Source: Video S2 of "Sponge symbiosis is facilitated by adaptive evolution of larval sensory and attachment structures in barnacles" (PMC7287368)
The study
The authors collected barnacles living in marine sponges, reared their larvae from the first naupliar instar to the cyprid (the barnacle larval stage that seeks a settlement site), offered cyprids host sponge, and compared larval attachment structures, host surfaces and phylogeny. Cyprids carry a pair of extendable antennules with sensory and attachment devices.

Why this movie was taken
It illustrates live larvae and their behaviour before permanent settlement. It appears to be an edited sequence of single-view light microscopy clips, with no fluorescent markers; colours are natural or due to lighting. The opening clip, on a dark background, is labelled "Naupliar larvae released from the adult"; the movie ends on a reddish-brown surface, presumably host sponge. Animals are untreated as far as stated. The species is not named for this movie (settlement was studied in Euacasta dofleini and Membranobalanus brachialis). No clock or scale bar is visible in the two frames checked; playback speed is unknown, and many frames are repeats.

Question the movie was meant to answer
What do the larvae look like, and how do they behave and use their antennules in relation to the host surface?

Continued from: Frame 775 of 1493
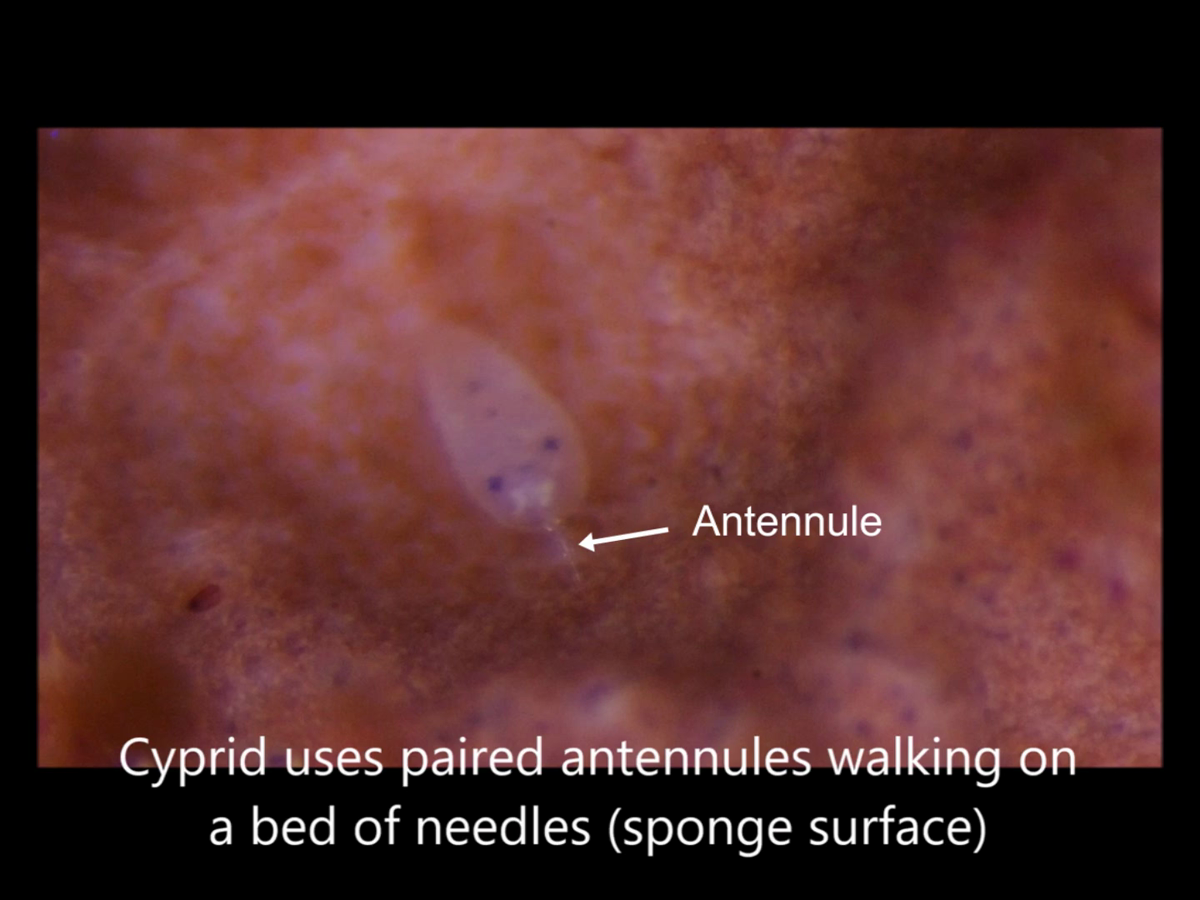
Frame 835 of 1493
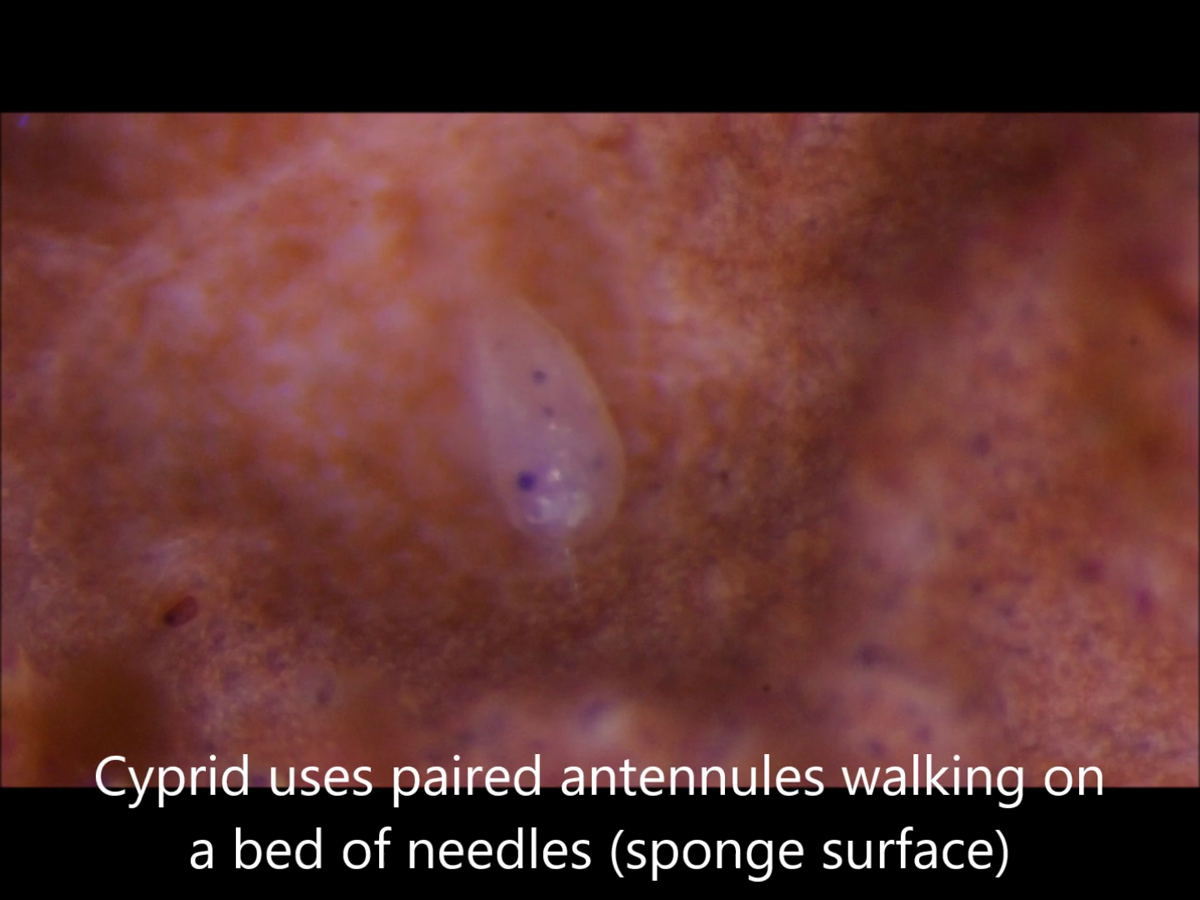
The cyprid lies at a different angle around a point ahead of its body, which is the first positional evidence that an antennule is holding the sponge. The labelled view was a frozen still, so the pivot itself is not shown and its speed is unknown. Once the roughly 6% enlargement of the view is allowed for using marks on the sponge, the visible antennule tip lies at almost the same spot in both postures, while the tail end is about a quarter of a body length away. The carapace and eyes differ together by about 15 degrees. One eye is now much fainter, so the larva has probably also rolled slightly or changed depth.

Antennular muscles turning the body around an anchored tip would explain this, and in other cyprids such swivelling about the attachment point marks inspection of a surface (PMC5378130). Water movement could equally swing a tethered larva, and a tip snagged on a spicule would pivot much like one stuck by its disc. With only two postures, a release and re-placement, or a switch of antennules, could have gone unseen. No alternating step or forward progress is shown yet, so the caption's walking remains unconfirmed here.

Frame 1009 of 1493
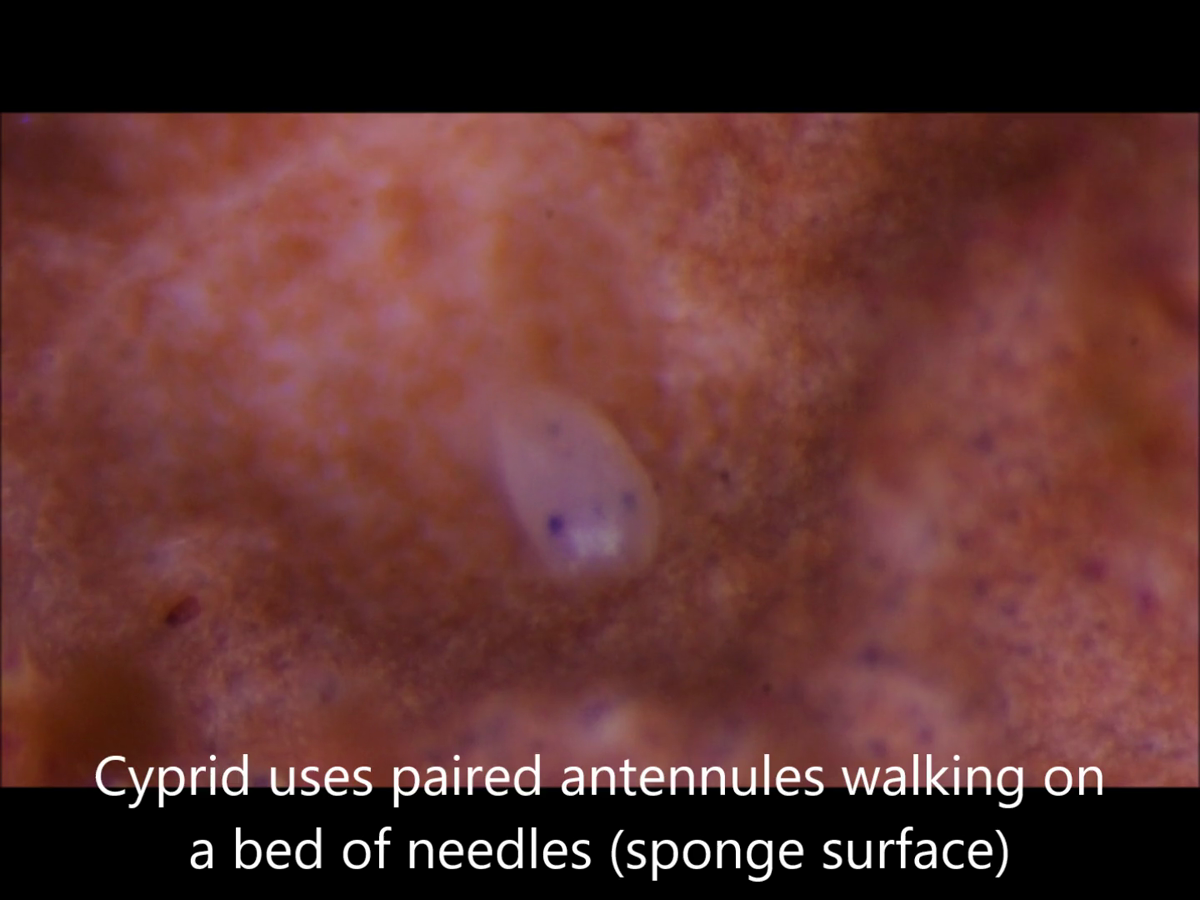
The cyprid rocks from side to side about a planted antennule, then brings its body forward over that hold, the first body advance on the sponge in this clip. Early in the interval the body swings through roughly 15 to 20 degrees and back twice, carrying the eyes about a quarter of a body length each way, while the lower end of the antennule stays at nearly the same place on the sponge. The body then holds fairly still with its front end drawn back by roughly a tenth of a body length. A paler process beside the antennule may be the second one. Finally the body advances by about a quarter of a body length, covering the antennules.

Repeated turning about a fixed tip is what an animal swivelling on its antennular muscles would do. In other cyprids this oscillation about the attachment point marks inspection (PMC5378130), so here it fits close examination better than walking. The final advance, probably by contraction against the same hold, partly supports the caption's walking, though release followed by a weak swim or drift could look similar. The shortened, blurrier outline suggests the body also pitched or changed depth, so the distance is approximate. The second eye is clear again, indicating a slight roll. Alternating placement of the two antennules remains unseen.

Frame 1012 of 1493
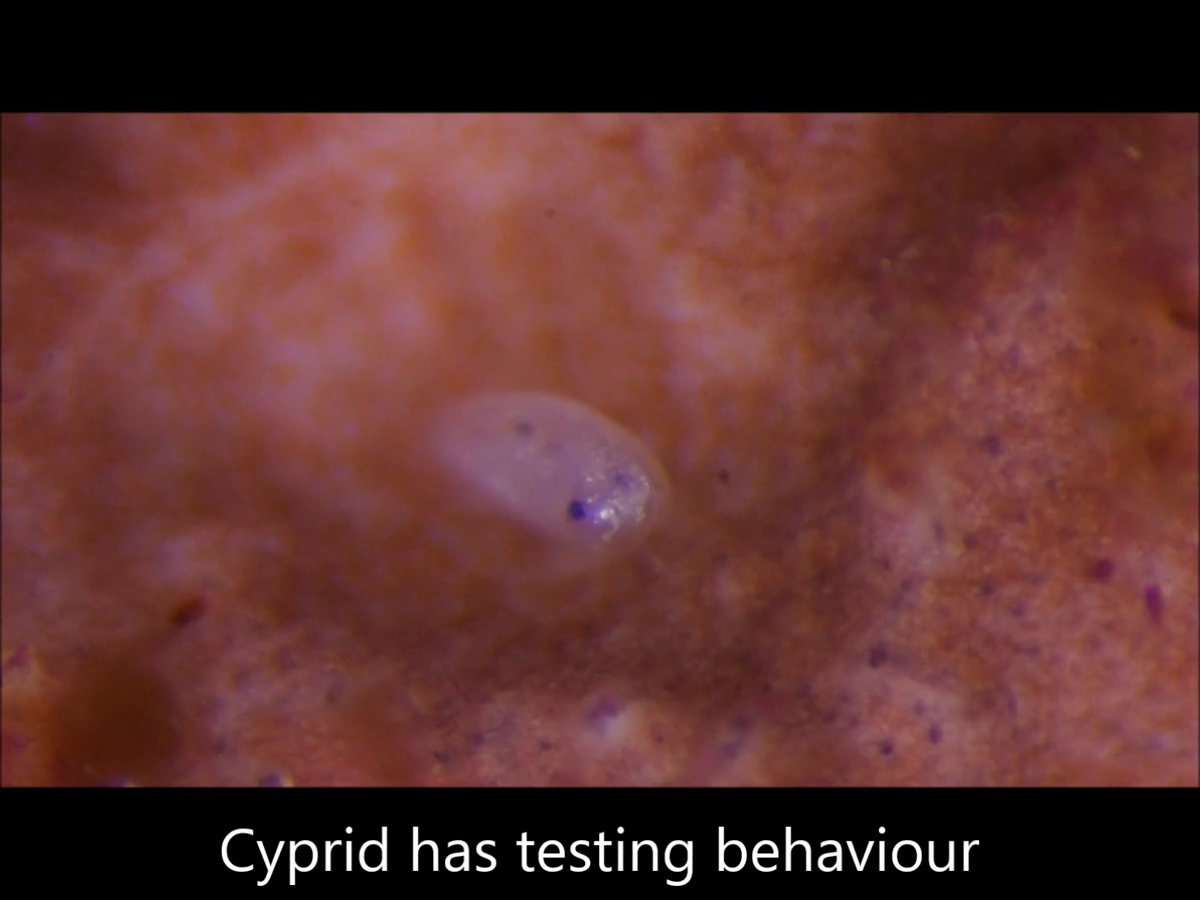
The cyprid is still at the same spot on its host but now faces a different way, in what the authors caption as "testing behaviour". The sponge marks match almost exactly, so this is the same site and probably the same larva. The abrupt change of posture and focus points to a cut, so the turn itself is not shown and its duration is unknown; nor need the two clips be in the order they were filmed.

Between the two postures the long axis differs by roughly 30 degrees. The eye region has moved by only about a tenth of a body length, while the tail end sits about a fifth to a quarter of a body length away. The eyes also appear closer together, so the larva has probably rolled. Reorienting about the front end fits antennules planted beneath it, but none is visible now, and a lift-off and return could have been edited out.

In other cyprids, inspection means staying in one place and probing the area around the attachment point with the antennules and their sensory setae (PMC5378130). Here, testing is still the caption's reading; no probing is visible yet.

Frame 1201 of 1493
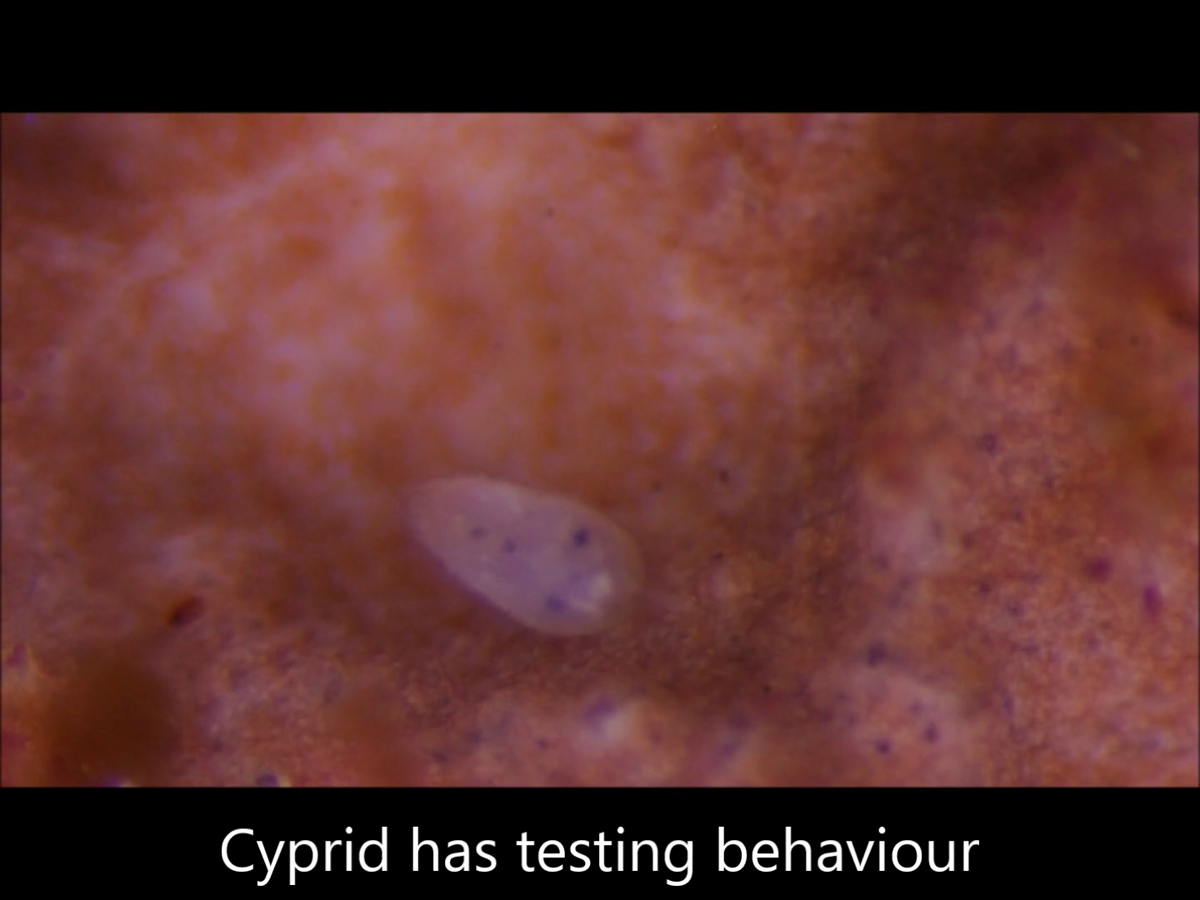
The cyprid now probes its host repeatedly. It first shifts about 0.4 of a body length across the sponge, partly sideways, and its eyes appear farther apart, so it has probably rolled back to show its dorsal side. As it arrives, a jointed antennule reaches about a third of a body length beyond the carapace. The antennule then shows clearly in three bouts. In the later two the body leans about a tenth of a body length toward it and then eases back. Between bouts only its base and sometimes a glint near the tip remain visible, so it probably changes angle or bends instead of withdrawing fully each time. It finally fades from view.

A stepping antennule should grip and haul the body after it, so reaching and rocking without net advance fits sampling better. In other cyprids, inspection pairs one antennule touching intermittently with the other held as a firmer pivot (PMC3708932), which this would resemble and which supports the caption's "testing". Tip contact is not visible, though, and repeated failed grips would look similar.

After the last reach, the eyes stay nearly in place while the tail swings, turning the body about 20 degrees before it settles. The other antennule may be anchoring the front from beneath, but it is not resolved. Permanent attachment is not shown.

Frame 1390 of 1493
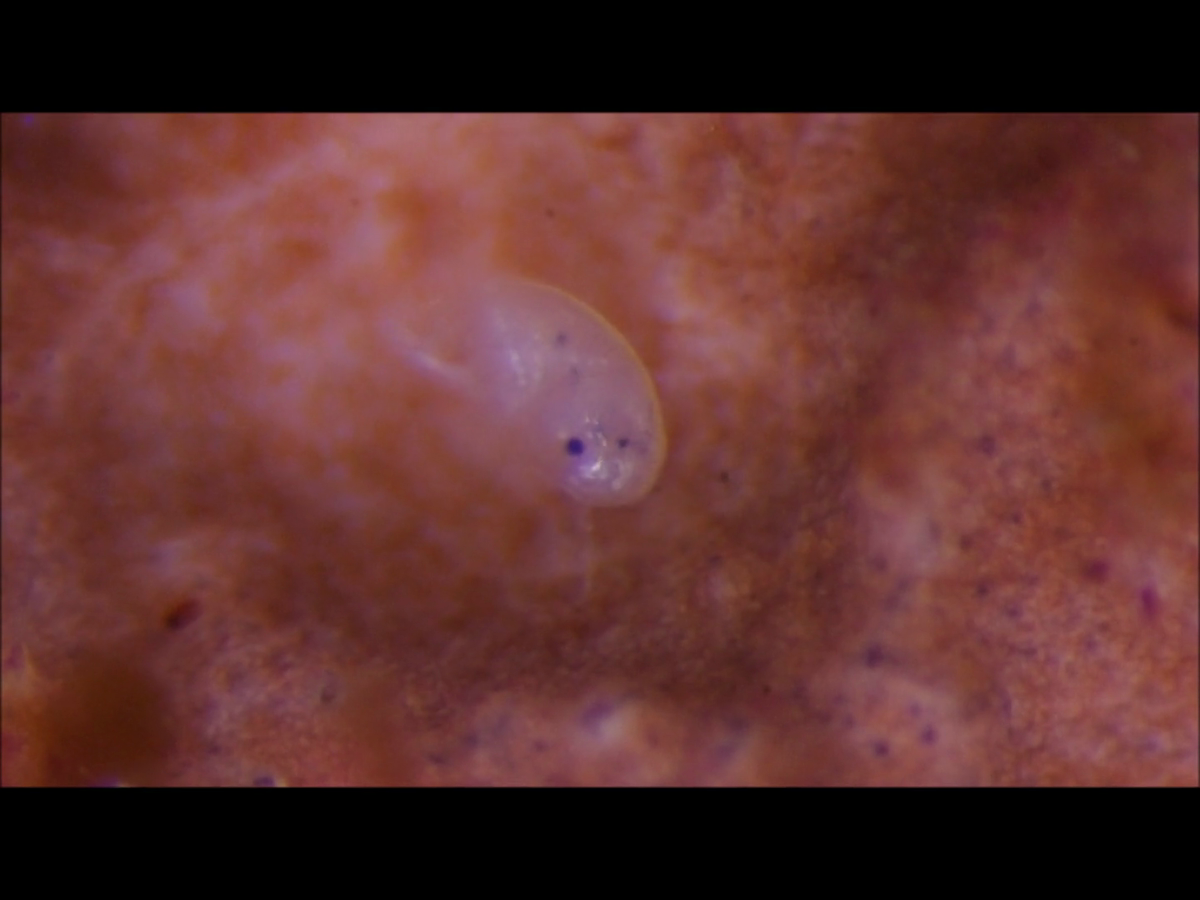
The cyprid probes with an antennule again, then lifts its body and backs off with its thoracic limbs spread. An antennule shows faintly ahead of the carapace, fades, reaches out clearly again by roughly a third of a body length, then withdraws while the body only shuffles and turns slightly. This further reach without a following haul strengthens the sampling reading, although tip contact is still unresolved.

The larva then tilts abruptly, shifts slightly forward and blurs, as if rising off the focal plane, and thoracic limbs trail behind it. Over the next 40 or so frames it glides back, ending about 0.6 of a body length away, turned by roughly 30 degrees and rolled toward its side with fine limbs projecting from the ventral gape. A thoracic stroke probably drove the quick lift. The slower return is mostly backward and sideways, which a forward-driving stroke would not produce alone; drift, recoil or a pull from the antennules could.

An antennule reappears beneath the front with its end on sponge that had lain under the front of the body before the lift. It may therefore have kept a hold there throughout, with the probing done by the other antennule, or it may have let go and gripped anew. Neither host rejection nor permanent settlement is shown.

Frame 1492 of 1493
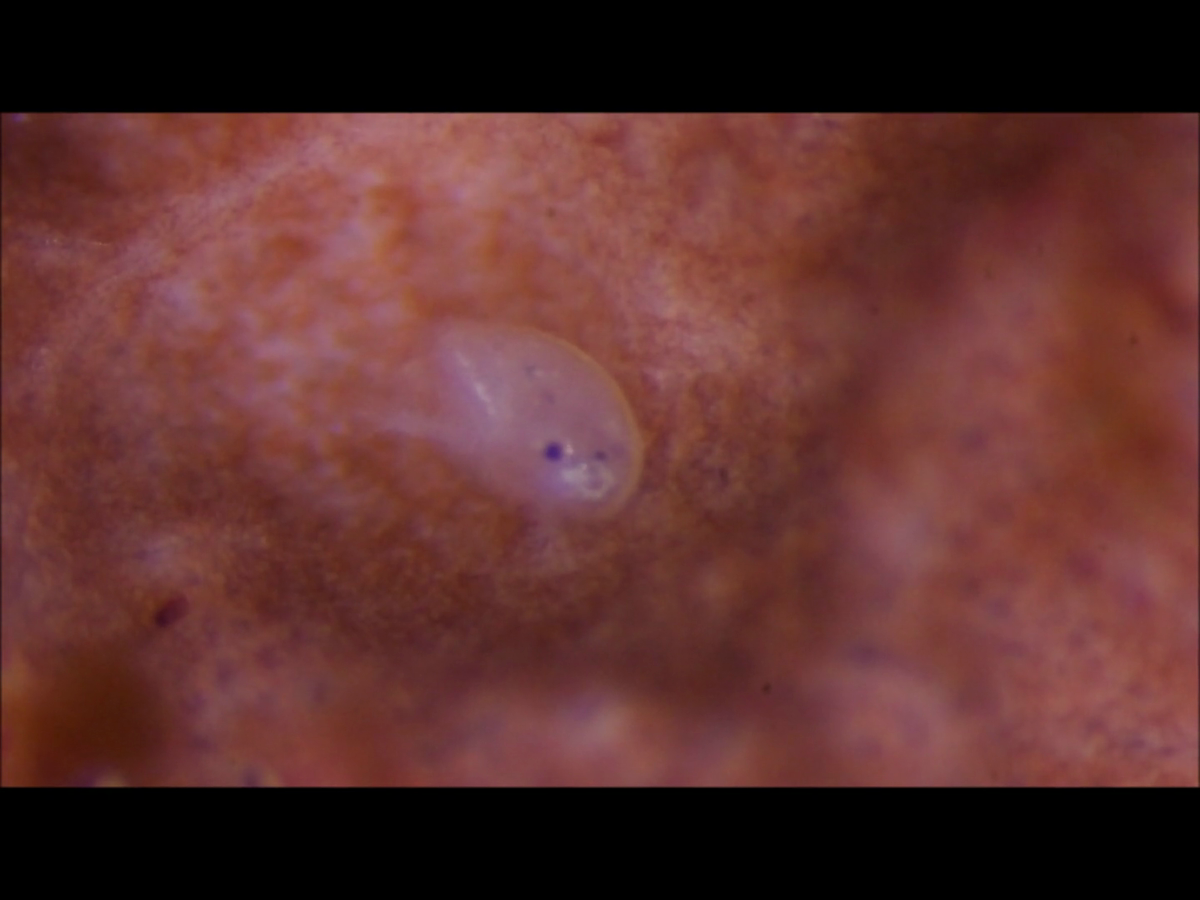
The cyprid stays at the same spot beside the sponge instead of swimming off, so its lift has not become a departure, at least for now. Against a fixed mark on the sponge, its eyes slip about 0.2 of a body length toward the rear and side, then recover roughly half that distance. The long axis turns by about 20 degrees and mostly swings back. Meanwhile the antennule's lower end, where visible, stays near one place. It lies within a few hundredths of a body length of the point held in the clip captioned as walking. The cyprid has therefore either gripped the same point again, or the captioned clips were not shown in the order they were filmed.

Rocking about that point suggests antennular muscles moving the body over a temporary hold. The tip fades later, though, and a weak thoracic stroke or water movement would also fit: the limbs shift at the ventral gape, fade, then reappear faintly.

The focal plane moves to the sponge beside the larva, and the larva remains fairly sharp there, so the two probably lie at similar depth. The movie ends with exploration still under way. Neither cement release nor metamorphosis is seen, so commitment to this host remains undetermined.

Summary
Sponge barnacle larvae divide dispersal and site-finding between two body plans, shown here as separate clips that need not follow one animal or the order of filming. Timing is by frame number because playback speed is unknown; the labelled views at 214–271 and 775–832 are frozen stills. Nauplii (frames 1–211) swim and turn with splayed limbs. Cyprids (from 214) enclose the body in a carapace, with thoracic limbs probably for swimming and antennules free for contact. In open water a cyprid alternates pauses with sudden darts, each of the two departures preceded by an outward comb of thoracic limbs (307, 430), and once tucks those limbs almost entirely away (about 493–505).

Offered sponge (535–772), a cyprid makes bursts away from it and returns, partly carried by moving water, without visible contact. On the sponge (835–1009) a cyprid rocks twice about a nearly fixed antennular tip, then brings its body forward, probably by antennular muscles pulling against a temporary hold. In the "testing" clip (1012–1492) an antennule reaches out repeatedly with little body movement (about 1054–1138, 1282–1309). The body then lifts, probably by a thoracic stroke, and glides back about 0.6 of a body length (1330–1390). It remains beside the sponge, uncommitted, at 1492.

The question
The movie answers this partly. Larval form is clear at low resolution: limbed, shield-like nauplii (1–211) and spindle-shaped cyprids with a carapace, probable paired eyes, antennules and thoracic limbs (214, 775). Behaviour is fairly clear: stop-and-go movement, turning in place and local exploration. Antennule use is less certain. The near-fixed tip during rocking (847–901) and the later body advance (985–1009) support temporary grip, and the repeated reaches support probing. Rocking about the attachment and probing around it are the marks of inspection in other cyprids (PMC5378130). However, alternating steps, tip contact and individual spicules are unresolved, so the captioned walking on "needles" is only partly confirmed. The movie shows neither attachment structures in detail, nor host preference, nor permanent settlement.

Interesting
1. The cyprid reaches out an antennule in at least four bouts without hauling its body after it (1054–1309). This could be sensory probing while the other antennule serves as pivot, as in other cyprids (PMC3708932), or repeated failed grips on spicules. High confidence in the movement, low in its purpose. Test: high-speed side views on live sponge, spicule-free sponge extract gel and inert textured surfaces.

2. The cyprid's antennule ends near the same point on the sponge in both clips (835–1000 and 1432–1444), even though the body lifts and shifts in between as shown (1330–1390). One antennule could keep a hold through such movements, it could return to a favoured point, or the clips could be out of order. High confidence in the shared position, low in the explanation. Test: uncut, time-stamped recordings that follow both antennule tips.

3. The cyprid draws its thoracic limbs almost entirely inside the carapace (about 493–505), and none shows outside it early on the sponge (775). Tucking might protect limbs from spicules or cut drag. High confidence in the retraction, low in its function. Test: compare tucking frequency in open water, on smooth surfaces and on spiculate surfaces.

